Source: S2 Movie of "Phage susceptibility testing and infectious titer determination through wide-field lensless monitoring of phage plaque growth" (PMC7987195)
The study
The authors place a culture dish directly on a camera sensor (22.3 × 14.9 mm, 4.3 µm pixels, no lens), light it from above with a green LED (518 nm), and film how bacteria and lytic phages interact in soft agar, as a possible aid to phage therapy tests.

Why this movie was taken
It belongs to the part of the study on detecting phage resistance. The clinical isolate Klebsiella pneumoniae R405 TMP-8 is mixed with the lytic phage vB_Kpn_5055 in a single layer of soft agar. There is one panel and no stain: grey level reports transmitted light. Growing bacteria make an area darker; areas where bacteria are lysed (plaques) look brighter. The printed clock (h:min:s) runs from 00:00:00 to 22:50:00 over 138 frames, so about 10 min per frame. Scale bar 1 mm. The paper details incubation at 37°C and a silicone oil cover for its other bacterium; the same is likely here but not stated.

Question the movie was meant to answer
How does the bacterial layer change over time with this phage, across the field and inside any plaques?

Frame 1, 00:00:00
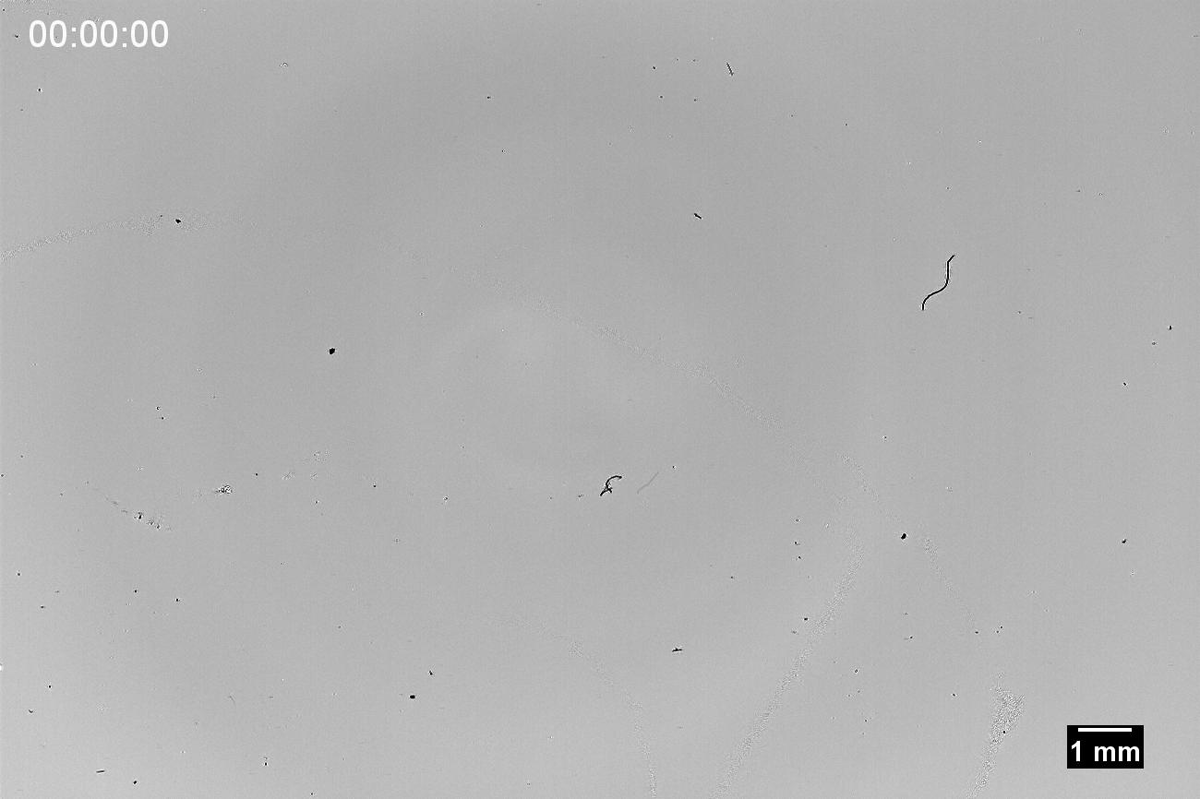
Klebsiella pneumoniae R405 TMP-8 cells and lytic phage vB_Kpn_5055 have just been mixed in one layer of soft agar, where each bacterium is held in place and should divide into a microcolony while the much smaller phages diffuse through the gel. In lytic infections generally, a phage binds a surface receptor (in Klebsiella often the capsule), injects its genome, and bursts the host tens of minutes later, releasing many progeny. Repeated rounds spread outward from one infected cell and open a plaque, usually until the surrounding bacteria stop growing and no longer support efficient replication. Rare bacteria that phage cannot infect, often mutants with altered capsule or other receptors, can survive and grow where their neighbours have died. The experiment therefore sets growth, lysis and possible resistance against each other over almost 23 hours.

At the start, neither partner has left a visible mark: the layer transmits light almost evenly, with no bacterial turbidity and no plaques. The bacteria are presumably present but too small and too sparse to dim the light, and a plaque cannot show until a lawn exists around it. The sharp dark specks and fibres are already there before any growth, so they are probably debris rather than colonies.

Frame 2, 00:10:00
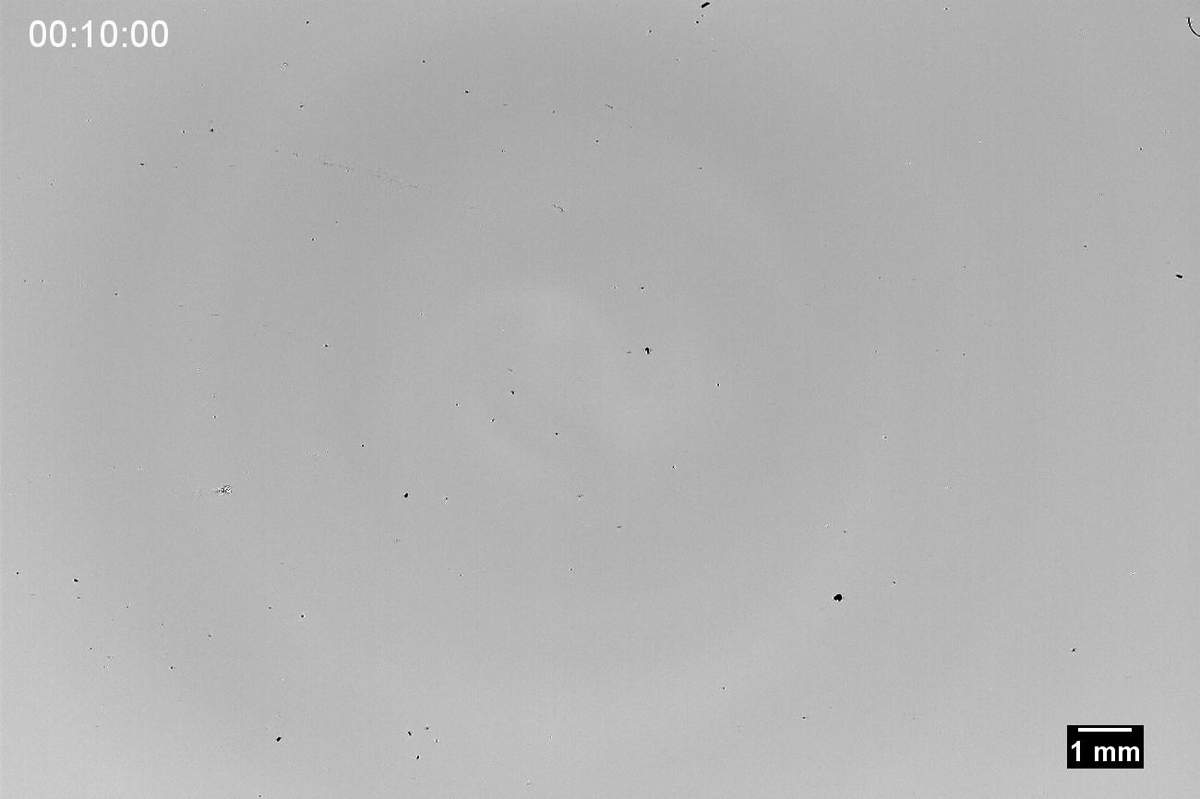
The bacteria have not yet grown enough to dim the light, and no lysis shows: the layer remains evenly clear after ten minutes. That fits the biology. Newly embedded Klebsiella are probably still in lag or, at most, near a first division, far too few to make the gel turbid. Phages are probably diffusing and adsorbing, and some may already have injected their genomes, but in lytic infections generally the first bursts usually come later. Even an early burst would go unseen without a lawn around it.

Most of the dark specks and the long fibres have vanished or been replaced at once, while a few marks stay exactly in place. Neither growth nor lysis could do this. The dish was probably moved, placed or swapped between the frames, so the first frame is not a reliable local baseline for this layer, and this one can serve only if the scene now holds still.

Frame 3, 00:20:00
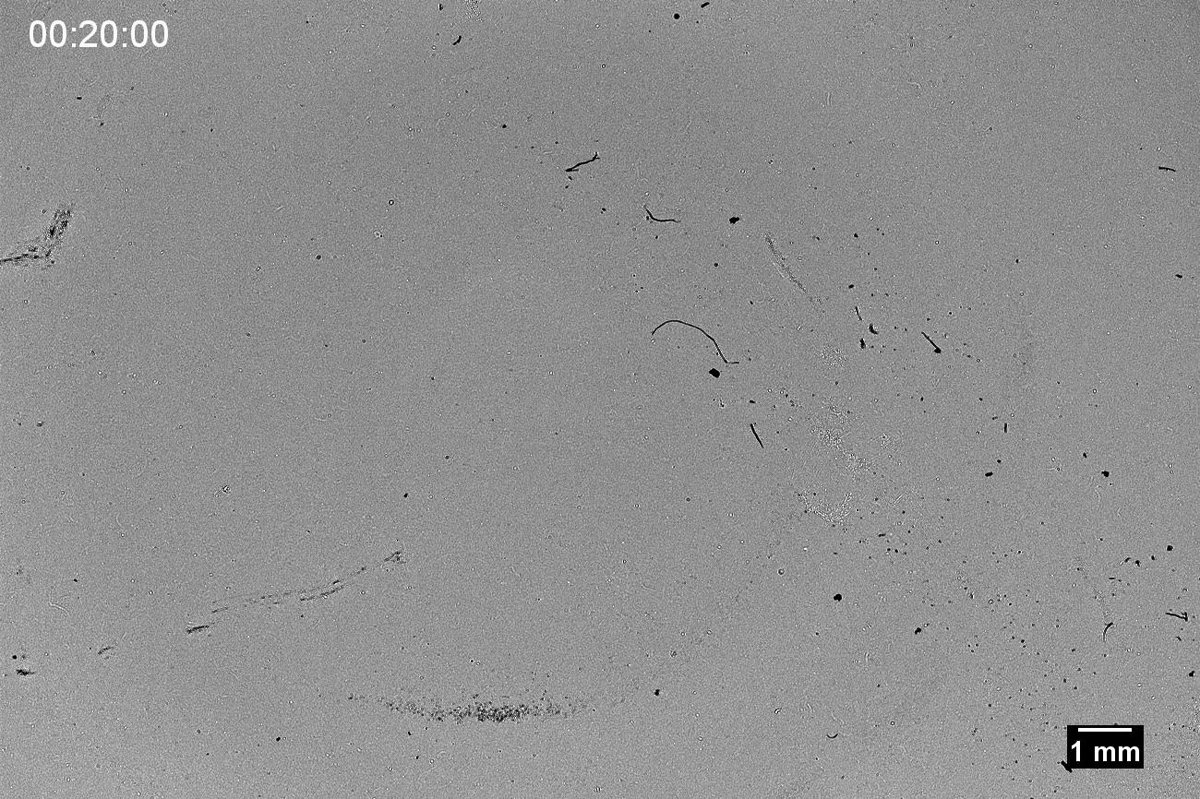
The bacteria have still made no growth that can be recognised, and the phages have opened no plaque. The layer is about a fifth darker and finely grained everywhere at once, but Klebsiella could manage roughly one division at most in ten minutes, and probably none while in lag. Growth this early could not cause such a drop in transmitted light, nor place fibres, streaks and a millimetres-long band of specks in the gel fully formed. A few specks have kept their exact positions while nearly everything else is new, so those few probably sit on the sensor and the rest came with a dish that was placed or shifted between frames.

The ten-minute frame is therefore not a safe baseline either, and may not show this layer in its final position. Growth should be judged from here, provided the scene now holds still. Adsorption and the first infections may be under way, but nothing here shows them.

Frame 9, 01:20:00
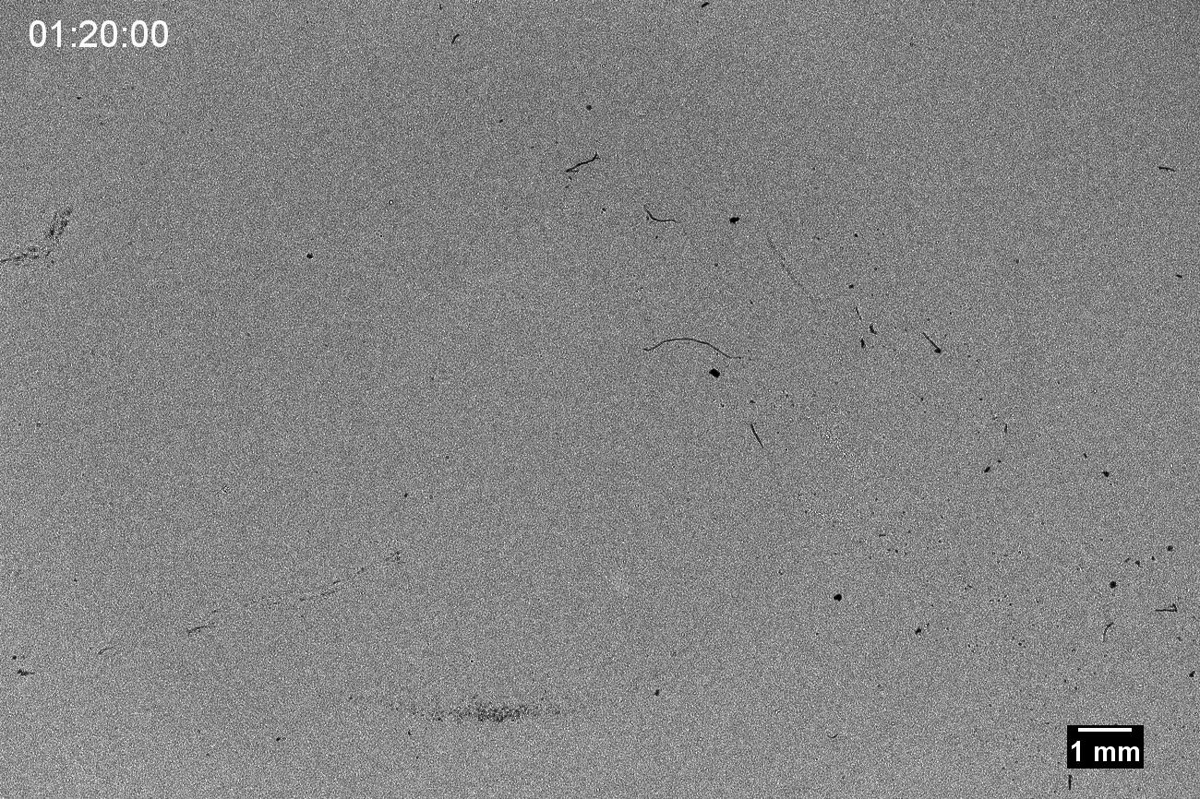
The bacteria now appear to be growing throughout the layer. Transmitted light falls gradually across the whole field and the grain coarsens, most clearly after about 50 minutes. Because most fibres and specks now hold their places, a moved dish is unlikely to explain this. The pace suits Klebsiella leaving lag and dividing a few times, each trapped cell probably starting a microcolony that scatters light. Thickening turbidity could also be softening the debris shadows as they fade, though sensor noise or contrast scaling may add to the grain. The 20-minute frame therefore serves as a usable baseline.

The phage has opened no definite plaque. One faint, brighter patch, roughly half a millimetre or less across and below the middle of the field, persists over the last few frames. It may be an early focus where lysis is outpacing growth, but it needs to enlarge to be convincing. Hidden infections are probably under way elsewhere, and nothing yet speaks to resistance.

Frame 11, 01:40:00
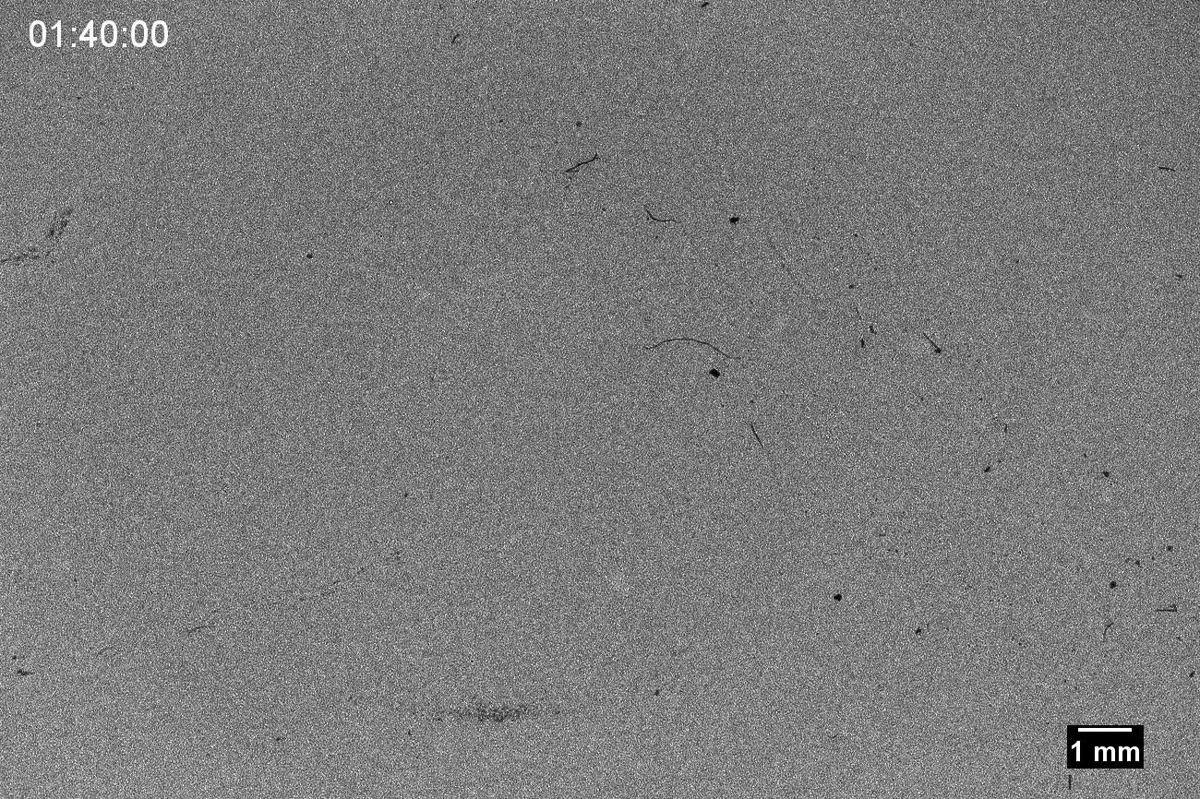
The Klebsiella lawn keeps thickening: over these 20 minutes the whole layer dims further in steady steps and its grain becomes more pronounced. At a typical fast Klebsiella doubling time this is about one more division, and each trapped cell has probably become a small cluster. The finest specks and thin fibres fade while the large ones stay put, which supports turbidity as the cause, because scattering by the bacteria blurs small shadows before they reach the sensor.

The phage still shows no clear-edged plaque. The faint brighter patch below mid-field remains in place and stands out slightly more, without obvious enlargement. A few equally faint, similar-sized bright areas may be emerging in the upper and middle field, including beside a fibre on the right, but they barely exceed the grain. If real, they are probably places where successive bursts have begun to hold local density below that of the growing lawn. Continued widening would confirm this. Resistance cannot be judged yet.

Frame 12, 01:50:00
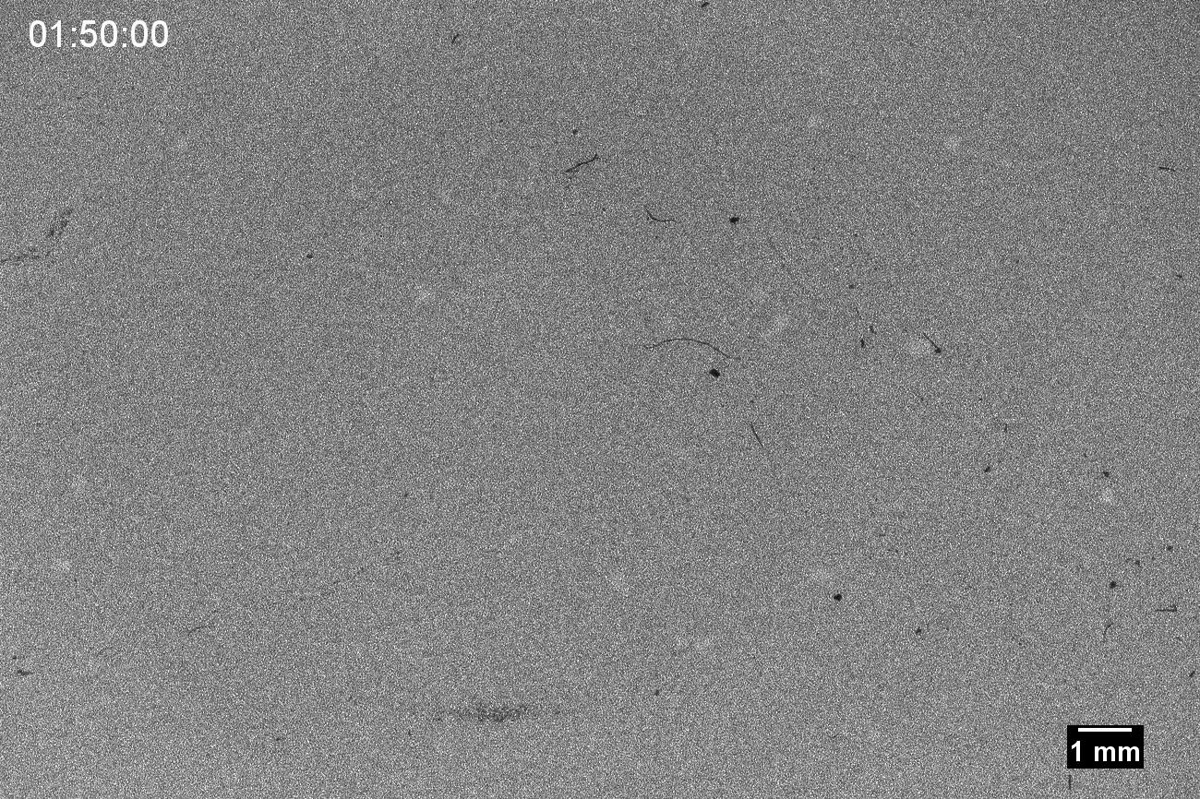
Phage vB_Kpn_5055 is now opening plaques across the Klebsiella layer. In ten minutes about a dozen faint brighter patches, mostly 0.3-0.5 mm across, have emerged at scattered sites, including near the left edge where the lawn was uniform before. The tentative area beside the right-hand fibre is clearer too, which supports reading it as an infection focus, while debris stays mostly in place, so a moved dish is unlikely. The faint patch below mid-field has not strengthened with them, so it may be a thin spot in the inoculum or gel rather than lysis.

Their near-simultaneous appearance and similar size suggest that phages mixed in at the start each founded a focus, and that several rounds of bursting and diffusion were probably complete before it became visible. Each focus probably shows now because lysis is removing cells while the surrounding lawn is turbid enough to give contrast. The soft edges and low contrast fit partial clearing, with live and infected bacteria still mixed inside. The whole layer also transmits about 6% more light than ten minutes ago, by the same fraction everywhere. Lysis should not act so evenly, so a lighting or exposure change is more likely, and lawn growth cannot be judged over this step. Nothing yet indicates resistance.

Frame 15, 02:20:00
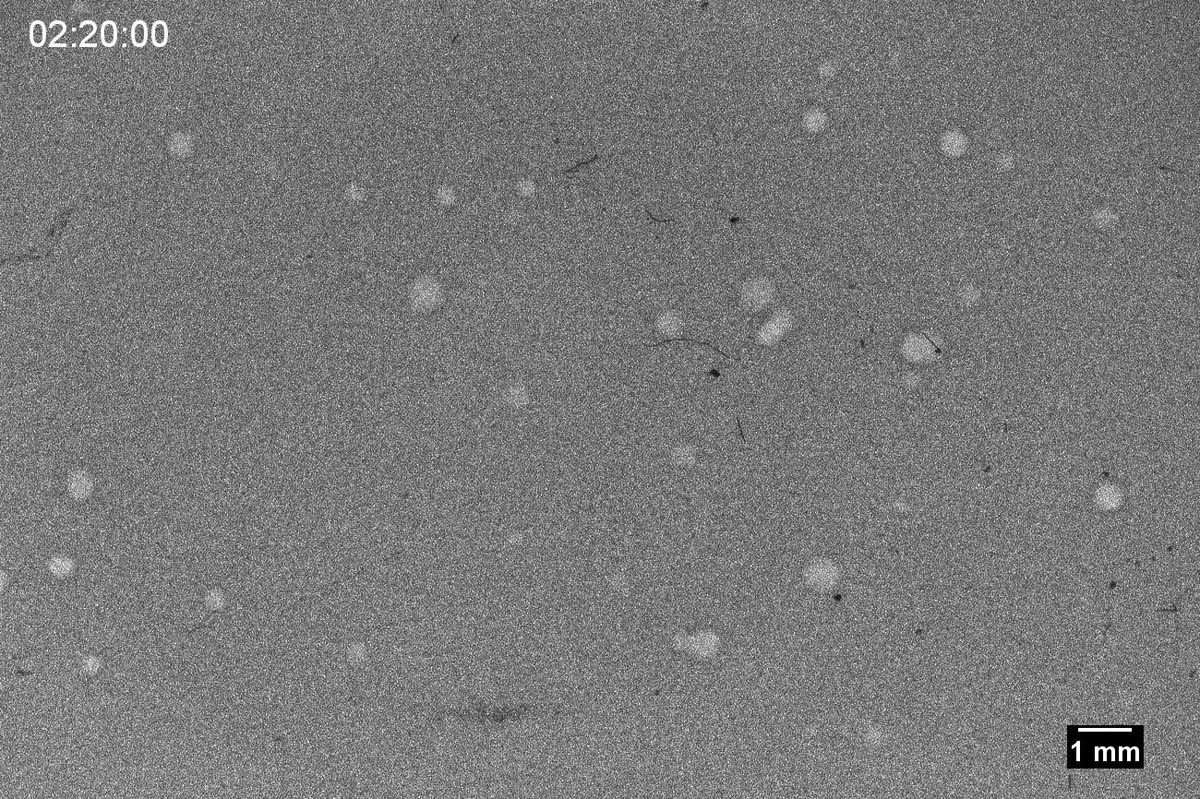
Phage vB_Kpn_5055 is spreading outward from established foci while new ones keep emerging, and the Klebsiella lawn continues to thicken around them. Foci visible at 01:50 have brightened and widened steadily into round plaques; the one beside the right-hand fibre went from about 0.45 to 0.6 mm across. Each ring of newly burst cells probably releases phages that diffuse through the gel to still-dividing neighbours, so the lysis front moves out equally in all directions.

Roughly thirty plaques now show, the later ones smaller and fainter. This staggering corrects my earlier reading of near-simultaneous appearance: founders probably differed in when they adsorbed and burst, or in depth in the agar. An elongated plaque right of centre and a close pair below it look like neighbouring foci starting to merge.

The darkening lawn, most marked in the last ten minutes, also raises plaque contrast, but the widening points to real spread. No regrowth shows inside plaques, though resistant microcolonies would still be too small to see.

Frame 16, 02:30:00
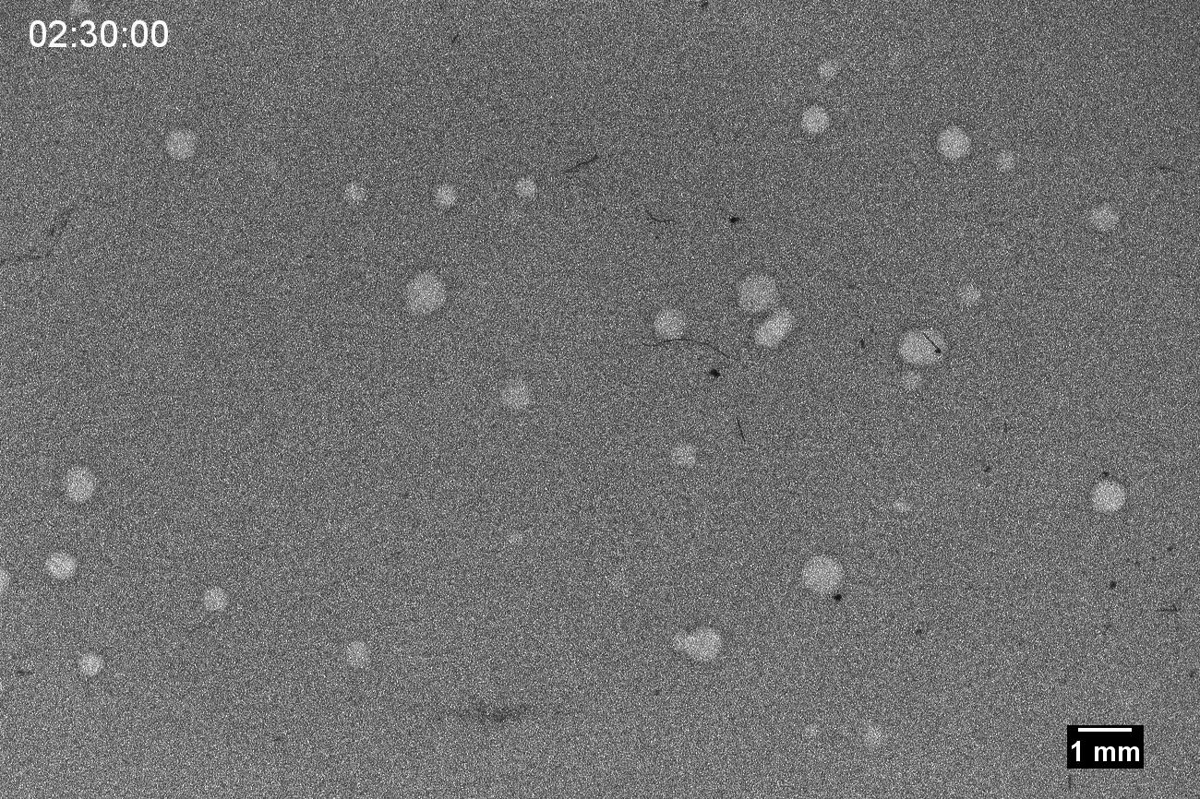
Phage vB_Kpn_5055 keeps pushing its lysis fronts outward while the lawn between plaques thickens sharply. Transmitted light through the lawn falls by about 8% in ten minutes whereas the cleared plaque centres hold steady, so dividing bacteria, not the lamp, cause the darkening. Two well-isolated plaques on the right grew from about 0.5 to 0.6 mm across, so each front advanced roughly 0.05 mm, or about 5 µm per minute. Their margins look crisper, probably because lysis is removing cells inside while growth continues outside. A faint dark rim around several plaques could be denser lawn, but lensless diffraction at the edge could also produce it.

The plaque beside the right-hand fibre is now oval, about 0.8 mm long, because a fainter lobe under the fibre has brightened. This looks like a second focus merging with the first, so its earlier widening was not all spread from one centre. By contrast, a thin band of lawn still separates the elongated plaque from its upper neighbour. Small, late foci mostly gain contrast. No regrowth is visible inside plaques.

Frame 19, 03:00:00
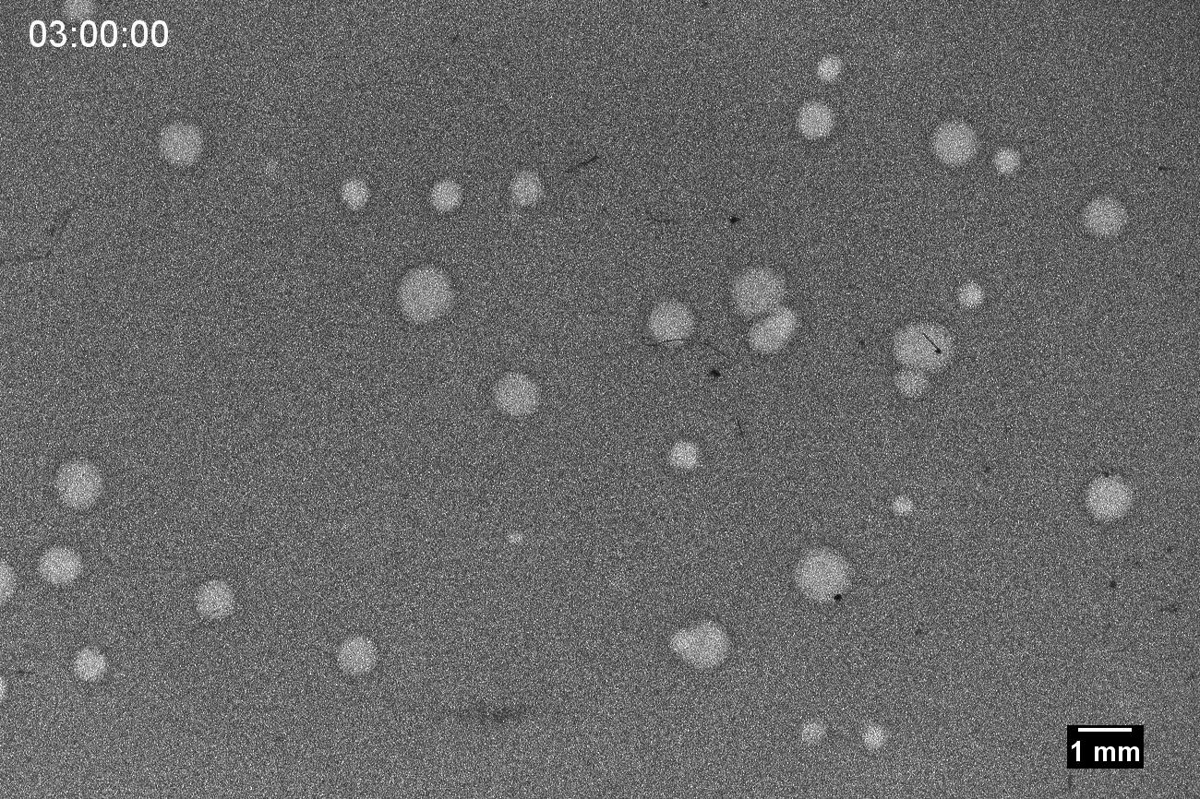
Phage vB_Kpn_5055 is still eating outward into a thickening Klebsiella lawn, but it is now mostly enlarging existing plaques rather than opening new ones. Several well-isolated plaques widen steadily from about 0.6 to 0.8 mm in 30 minutes, so their fronts advance at roughly 3.5-4 µm per minute. This is a safer estimate than my earlier 5 µm per minute from a single ten-minute gap, and does not prove slowing. Several small, late plaques widen less, by about 0.1-0.15 mm, while becoming more distinct. They may have started with fewer phages, or met denser bacteria whose bodies adsorb and hold back diffusing virions.

The small plaque below the oval one now touches it, and the lawn strip above the elongated plaque has nearly gone. Fibre shadows fade in the lawn yet stay sharp within the oval plaque, supporting turbidity as the cause of fading and lysis as the cause of clearing. No resistant regrowth is visible.

